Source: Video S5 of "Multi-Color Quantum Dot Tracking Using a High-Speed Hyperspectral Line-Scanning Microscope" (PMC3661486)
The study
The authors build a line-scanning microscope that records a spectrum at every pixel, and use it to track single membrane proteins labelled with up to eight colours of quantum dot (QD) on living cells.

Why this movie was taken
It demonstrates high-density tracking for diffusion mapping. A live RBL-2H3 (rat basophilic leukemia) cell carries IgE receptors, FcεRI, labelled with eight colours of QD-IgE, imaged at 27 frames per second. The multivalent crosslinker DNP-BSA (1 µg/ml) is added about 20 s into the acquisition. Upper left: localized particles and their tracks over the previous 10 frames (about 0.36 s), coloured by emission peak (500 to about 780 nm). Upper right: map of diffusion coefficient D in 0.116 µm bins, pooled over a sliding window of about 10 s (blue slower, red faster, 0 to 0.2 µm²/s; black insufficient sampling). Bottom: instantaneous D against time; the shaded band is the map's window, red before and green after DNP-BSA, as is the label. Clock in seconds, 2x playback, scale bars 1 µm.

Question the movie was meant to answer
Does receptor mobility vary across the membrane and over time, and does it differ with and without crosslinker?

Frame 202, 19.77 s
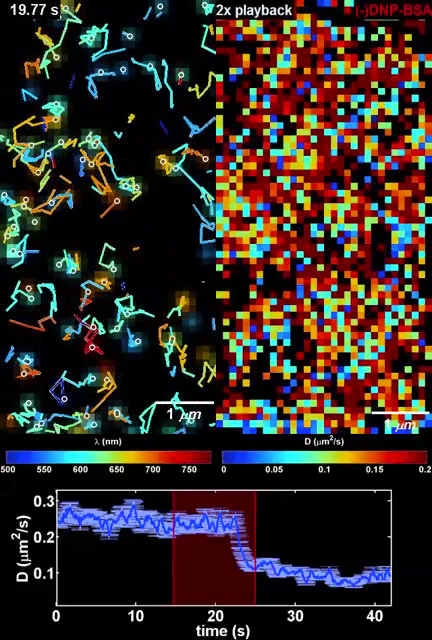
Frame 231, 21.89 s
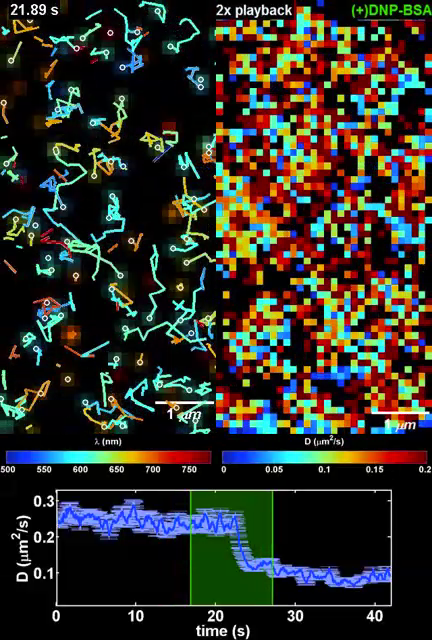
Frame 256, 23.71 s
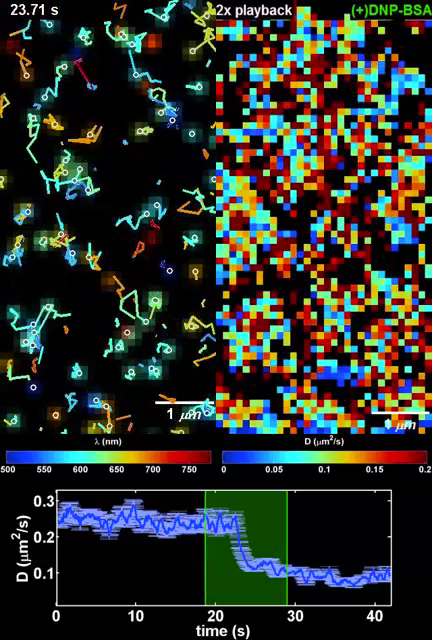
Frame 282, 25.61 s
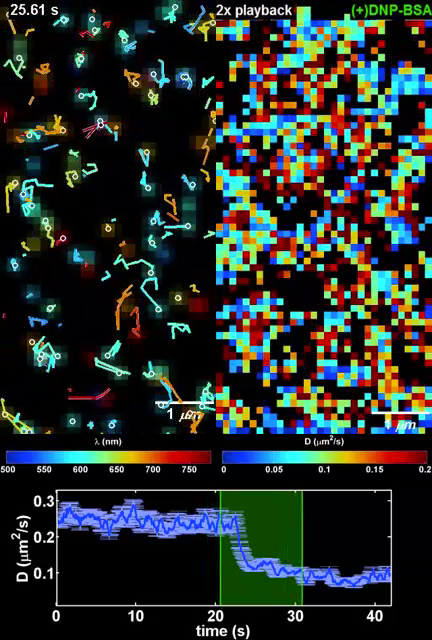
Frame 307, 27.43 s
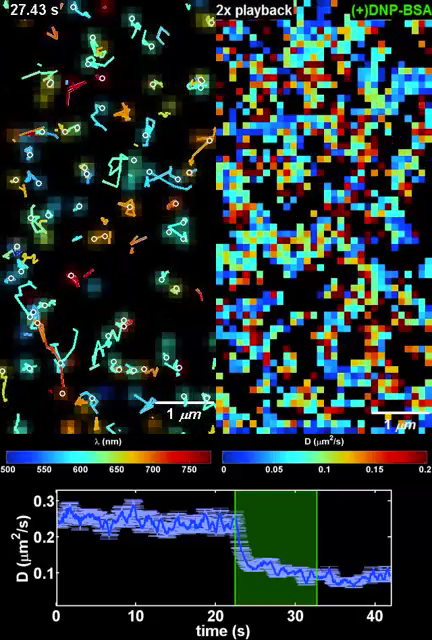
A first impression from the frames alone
A small slow patch stays in nearly the same place across non-overlapping map windows. Seen: a compact group of low-D bins, a few tenths of a µm across, appears here around frame 187 and is still there around frames 211-261, 273-311, 331-360 and 385-435, shifted by only about two bins. The window at frame 261 (about 19-29 s) and the one at frame 397 (about 29-39 s) share almost no data, so overlap cannot explain the recurrence. This qualifies the earlier summary, which found no lasting domain from bin-by-bin correlation over the whole map; a single local site could be hidden in that average. The patch is already visible when only about 1.5 s of slowed motion is in the window. Inference: it may be an early trapping site (actin-linked aggregate, membrane contact or endocytic structure). One or a few immobilized receptors that persist would look the same.

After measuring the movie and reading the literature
The slow patch follows a few drifting receptors
A 'slow patch' that seemed fixed in one cell's receptor-mobility map mostly follows the path of one labelled receptor, usually with a second beside it, that slowed after crosslinking and kept creeping, so it is not evidence of a lasting trapping site.

First, what could not be tested: the raw trajectories are not available, no actin or endocytic marker was imaged, and only this movie has a mobility map. Everything below concerns one patch in one cell.

IgE receptors on this mast-cell line slow within seconds of crosslinker. The first reader saw a small slow patch at mid-height on the right, recurring in windows that share almost no data, and suggested an early trapping site. Slow bins are there, and the spot was ordinary beforehand (median D 0.16-0.17 µm²/s; at frame 261, 59% of its sampled bins are below 0.06, against 20% map-wide). But the patch does not stay put. The early box is almost unsampled later, and the later core was fast at frame 261. The slow centroid moves about four bins.

The particle panel shows why. A green quantum dot creeps about 0.47 µm up the field between about frames 255 and 435, with no signal gap over about 0.45 s. Automatic linking recovers its last 6.6 s as one track, D about 0.004 µm²/s. Over five windows, 43 of 55 slow bins lie on or beside its path, although that strip is only 26-32% of the area. So the slow patch follows the particle.

A yellow dot is usually close by. After frame 345 the two move together on both axes (detrended correlation 0.50 and 0.65, n = 27), but earlier only on one, and negatively on the other. Their spacing does not shrink cleanly, and two of 12 other long green tracks also have a yellow neighbour about half the time. I therefore treat a bound pair as likely for the late part only. In frames 187-250 several dots cross the spot, so the first slow bins are unassigned.

Map-wide, disjoint windows share no more slow sites than randomly relocated maps (14 against 10.6, 95% limit 21). The test detects overlapping windows, but clearly catches a planted patch only when 12 of 20 bins are slow, so weak fixed sites are not ruled out.

Figure 7, the only figure of this experiment, marks no patch. The paper reports slow two-colour complexes in other acquisitions, including a dimer at 0.004 µm²/s (movies S3, S4). What remains new is small: one example in which a 'slow patch' is traced to particles, a caution for reading such maps. Crosslinking of this pair, and any tether, are inferred and untested.

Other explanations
1. Fixed trapping site (actin-linked, contact, endocytic) visited by changing receptors: about 0.08. For: green, yellow and orange QDs linger in rows 32-36 over frames 160-285; 22-33% of low bins are off the green path. Against: site not slow before crosslinker (median 0.16-0.17), slow centroid moves, no excess persistence. A weak or short-lived site is not excluded.

2. Two or more separate slow QDs near each other by chance, not bound: about 0.3 (compatible with the footprint reading). For: negative x co-motion before frame 345 and other tracks with a near yellow neighbour. Against: co-motion in both axes after 345.

3. One QD throughout, including before crosslinker: about 0.05. Yellow appears at similar positions earlier, but local D was then ordinary and other yellow QDs exist.

4. Tether to a moving structure: open. MSD/4t falls from 0.0052 (0.7 s) to 0.0022 (5.8 s), then 0.0025 (8.8 s), one particle, localisation error included. The 13 long slow tracks move in varied directions (median dy/dt -0.014 µm/s), against whole-field drift.

5. Sampling bias: contributes. Slow particles fill few bins repeatedly; sampled bins fall 1468 to 930 over frames 187-435. Not the whole cause, as the slow particle is seen directly.

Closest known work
Nearest, PMC3661486 (source; passages opened): same receptor, method and group; slow two- and three-colour complexes after crosslinking, and a 0.004 µm²/s dimer in GFP-actin cells. Same: speed and two-colour co-motion. Different: other acquisitions; no link from a patch in the S5 map to individual particles. That link, in one example, is all that is left as new.

PMC12687437 (review; passages opened): antigen-crosslinked IgE receptors form immobile nanoclusters. Same slowing; no tracking of one patch.

PMC7060040 (title and abstract only): KRas slow domains of about 70 and 200 nm. Similar type of claim, different protein.

Source refs 17 and 21 (earlier QD-IgE work) were searched for, not found in the open set, not read.

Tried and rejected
Repeated frames: none (minimum difference 6.6 grey levels). Whole-field drift: not supported. Pre-existing slow site: not supported. Excess map-wide persistence: none, limited power. Log-D correlation between disjoint windows 10-13 s apart 0.10-0.12 (0.00 for 187/331), against 0.48 for overlapping windows. Chance of a yellow within 0.15 µm was estimated at about 3% from mean density, but I do not lean on it: other long tracks show the density is not uniform. Strict linking gave only 13 long tracks, so colour-coded trail pixels were also used.

